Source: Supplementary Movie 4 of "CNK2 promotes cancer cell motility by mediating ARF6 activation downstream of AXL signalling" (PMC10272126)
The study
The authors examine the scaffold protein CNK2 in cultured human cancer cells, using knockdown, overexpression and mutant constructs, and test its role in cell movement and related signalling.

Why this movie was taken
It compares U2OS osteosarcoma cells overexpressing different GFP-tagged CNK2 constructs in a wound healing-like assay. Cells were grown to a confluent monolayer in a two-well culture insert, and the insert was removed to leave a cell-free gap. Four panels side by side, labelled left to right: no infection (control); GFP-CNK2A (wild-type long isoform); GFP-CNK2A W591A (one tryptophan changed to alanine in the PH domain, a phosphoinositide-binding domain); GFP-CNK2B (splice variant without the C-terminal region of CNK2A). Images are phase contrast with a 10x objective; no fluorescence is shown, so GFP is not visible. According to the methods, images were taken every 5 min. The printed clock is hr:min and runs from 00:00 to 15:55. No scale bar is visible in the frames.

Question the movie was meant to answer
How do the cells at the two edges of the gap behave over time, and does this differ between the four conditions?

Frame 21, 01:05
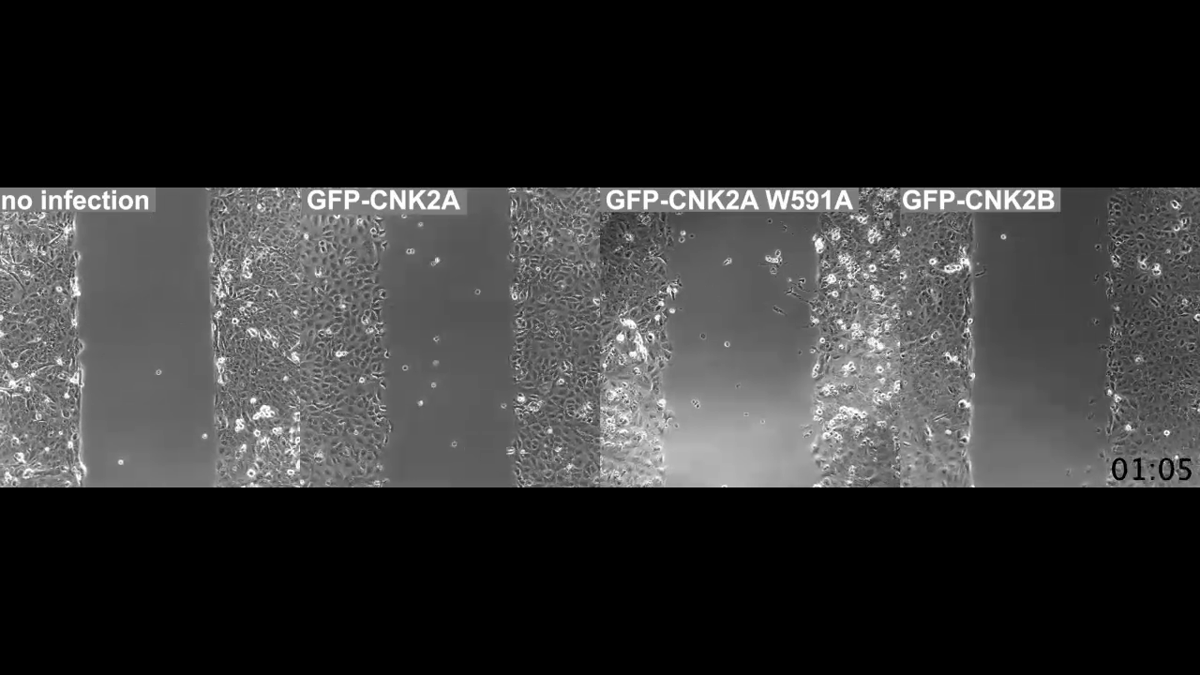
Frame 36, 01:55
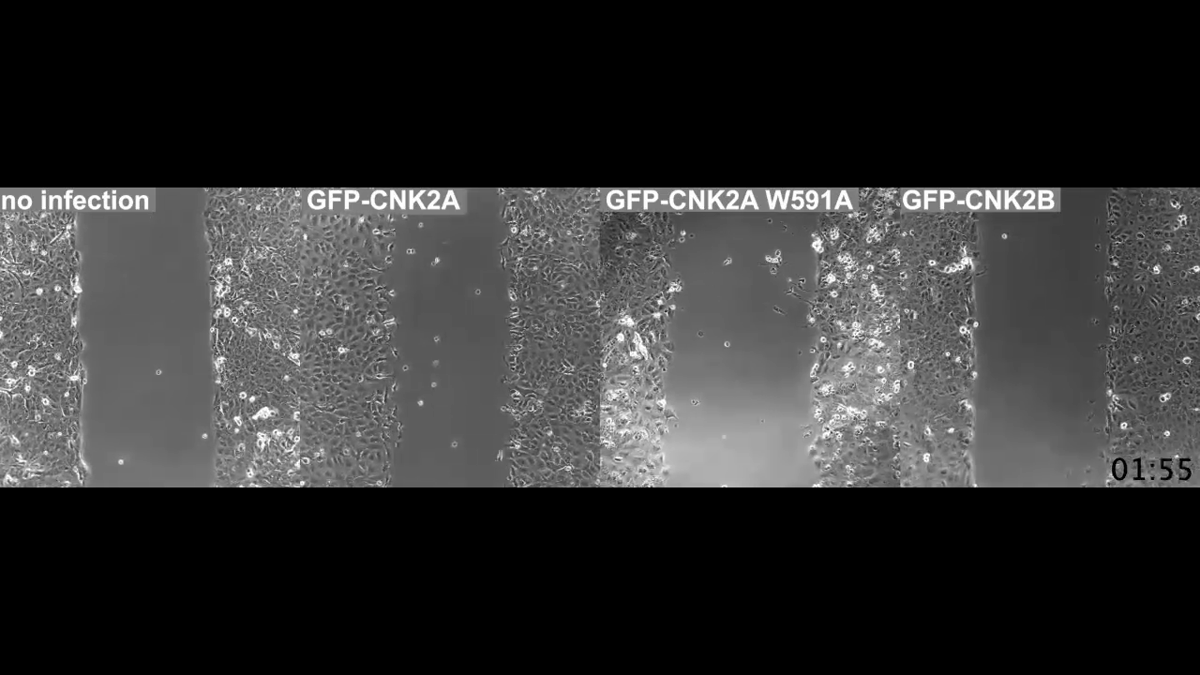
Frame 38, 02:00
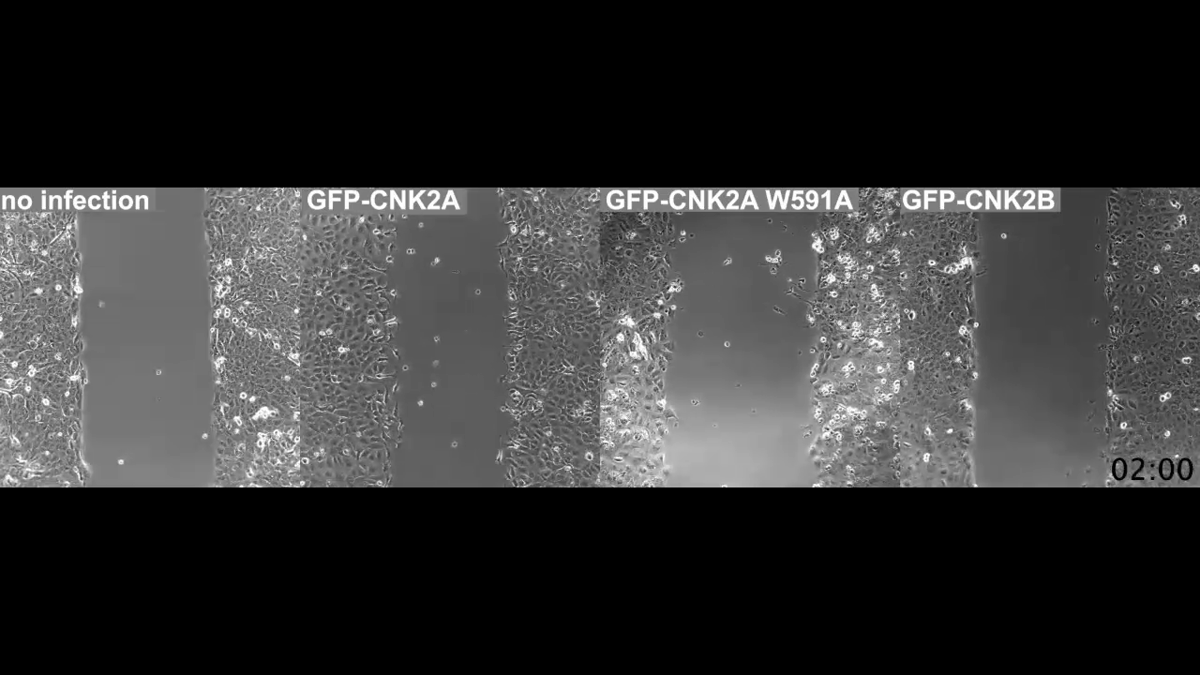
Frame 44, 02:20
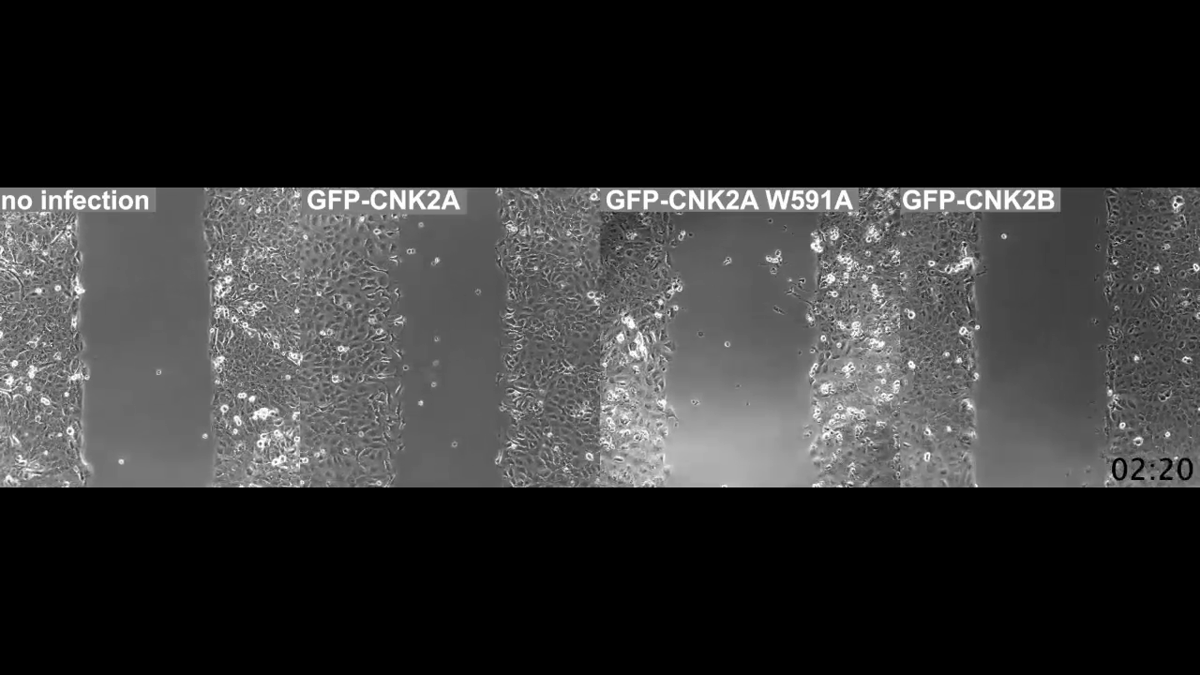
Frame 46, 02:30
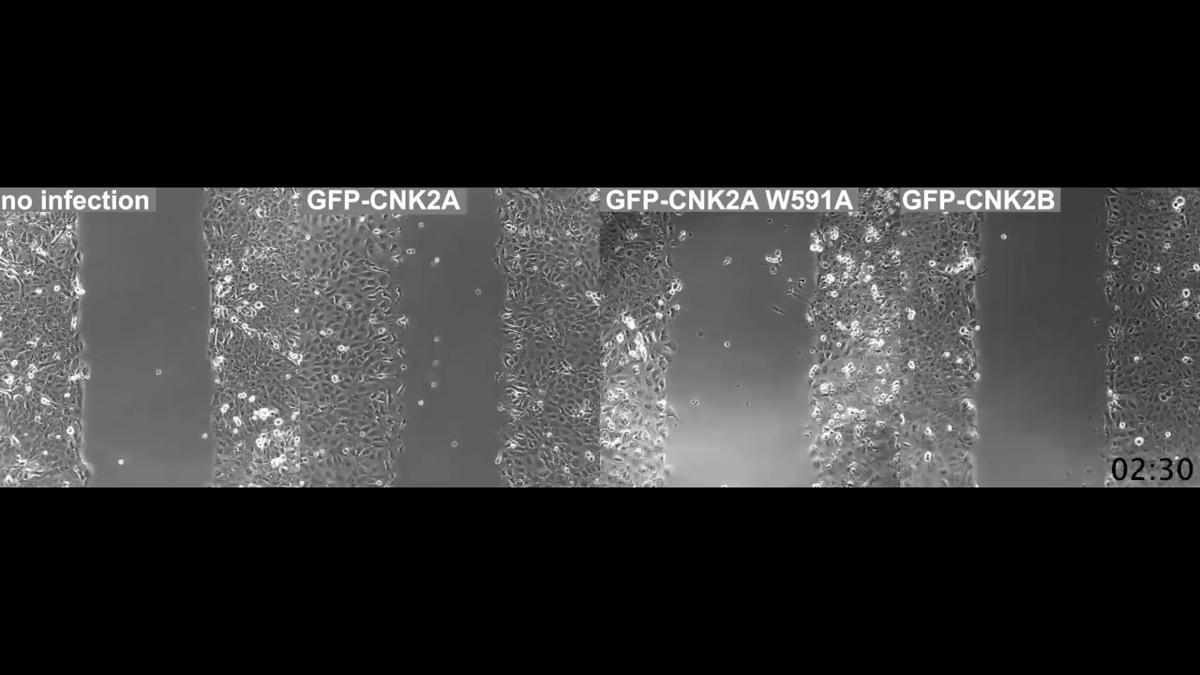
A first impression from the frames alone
CNK2A cells mainly lack the long start-up lag, as well as crawling faster. Seen: both CNK2A fronts loosen and advance from about 00:25 and move fastest at about 01:05-02:30. Control, W591A and CNK2B fronts barely move for about 2.5 h and reach their best pace only between about 04:30 and 11:45. The rate difference is therefore largest early and shrinks later. Established: edge cells must polarise and build new adhesions before they advance. Inference: membrane-bound CNK2A may leave cells already primed to polarise (Rac/Arf or receptor signalling), so that endpoint closure mixes an onset effect with a speed effect. A looser or healthier CNK2A sheet at plating is a real alternative.

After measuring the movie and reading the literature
CNK2A cells start early but mainly move faster
In one field of cancer cells given extra CNK2A, both edges of the gap start moving within about an hour while uninfected edges take about four hours, but most of the time saved comes from faster movement, and the early start is clear in only one of three related movies.

The tests this claim most needs, density-matched replicate fields and Rac/Arf6 sensors in the first two hours, cannot be run on these movies. What follows rests on one field per construct.

The movie shows four U2OS sheets closing a barrier gap. The first reader saw the CNK2A sheet set off at once while the others waited about 2.5 h, and proposed that CNK2A mainly removes a start-up lag.

The early start is real in this field. Both CNK2A fronts have lags under 1 h, and all six other fronts have lags of 1.4-4.2 h; both also move at 7.5-9.3 px/h against 1.9-3.5. For the whole gap, the lag is 0.2 h for CNK2A, 4.1 h uninfected, 2.5 h CNK2B. Optical flow behind the edge agrees: in hours 1-3, CNK2A edge cells move 2.7-4.5 times faster, and the others speed up gradually. The difference is largest early and shrinks, though by then the CNK2A gap is almost gone.

Two parts of the claim fail. The membrane-binding mutant W591A does not wait 2.5 h: its lag is 0.3-1.2 h, yet it stays slow. And lag is not the main effect: in the fitted model, of the time CNK2A saves in closing 60 px, earlier start explains 40% against uninfected cells, 25% against CNK2B and 13% against W591A. The uninfected 'lag' is partly a slow ramp, lengthened by a fading bright rim.

Repetition is weak. In rescue movies, lag with CNK2A is clearly shorter than in shNT cells in 1 of 3, weakly in one, unchanged in one, and shNT itself varies from 2.3 to 4.5 h. Starting state may contribute: uninfected edges begin as a ridge of rounded cells, CNK2A edges begin flat. But within fronts brighter stretches did not start later, in 8 of 8 fronts, and the dimmest edge, CNK2B right, still lagged 3.6 h.

The paper reports the larger component, higher velocity and closure for wild-type CNK2A only, from several experiments, with matching RAC1, ARF6 and RHOA changes. I found no timing of onset in the passages and figures opened. Separating onset from speed is known: Pax6+/- epithelium starts 2 h late and then moves normally. Arf-to-Rac scaffolds in wound filling are known too.

In short: early onset seen in 2 of 2 fronts of one field, 'mainly lag' rejected, cause and mechanism untested.

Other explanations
1. Starting state or handling of the culture sets the lag (about 20%). For: at 00:00 uninfected edges and the left CNK2B edge carry a ridge of bright rounded cells that flattens over 1-2.5 h, while the CNK2A sheet is flat with fewest bright blobs (45 vs 99, 66, 49); shNT lag varies 2.3-4.5 h between movies. Against: within fronts, brighter edge blocks did not start later (8 of 8 fronts not significant, rho -0.24 to 0.39, p 0.21 or more); the right CNK2B edge is the least bright of all (7.9) yet its fitted lag is 3.6 h; dark-body density, a crude proxy, is not lower in CNK2A (12.4 vs 9.4-11.5 per 1000 px2). A delay between insert removal and imaging cannot be checked. A flat edge could itself result from CNK2A lowering RHOA activity.
2. A separate priming/onset effect as the main cause (about 7%). For: the rate difference is greatest early. Against: speed is the larger part; W591A starts early; poor repetition.
3. Artefact of halo, drift or exposure (about 3% for the whole effect). Halo fading lengthens the uninfected lag and the CNK2A panel changes brightness in the first frames, but optical flow still puts CNK2A first.
The remaining 5% or so is unassigned.

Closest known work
Nearest: PMC10272126 (opened; source): same experiment and the speed increase; does not time onset. Left as new: only the onset timing in one field and its split from speed.
PMC1563477 (opened, passages): Pax6+/- corneal epithelium responds to wounding 2 h late, then migrates normally. Same separation of onset and speed, different gene and tissue; there onset is the effect, here speed is larger.
PMC3599651 (opened, passages): cytohesin 2-GRASP-Dock180 scaffold for Arf-to-Rac signalling in HGF-driven wound filling; same kind of pathway, endpoint at 18 h, no lag.
PMC4109844 (opened, passages): HGF/Met activation drives waves of acceleration from a wound edge; time-resolved, no CNK2.
PMC5774831 (opened, passages): Bowhead software, allows speed changes and delayed response; method only.
PMC4725353 (seen in search, not opened): latent and migratory phases in corneal wound healing.

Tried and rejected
The widest free run per row failed once the CNK2A gap broke into islands and was replaced by connected gap area. The lowest mask threshold gave a negative lag for CNK2A, not used for that panel. The first other-movie analysis has an area spike in Movie 3 shNT at about 17.7 h; only the first 13 h were refitted, where shNT late rates in Movie 3 remain noisy. Lags of nearly immobile knockdown and mutant panels are poorly defined and not interpreted. Edge brightness as predictor of local start time was tested and found nothing. Rounded-cell and density counts are unvalidated proxies. Single edge cells were not tracked.

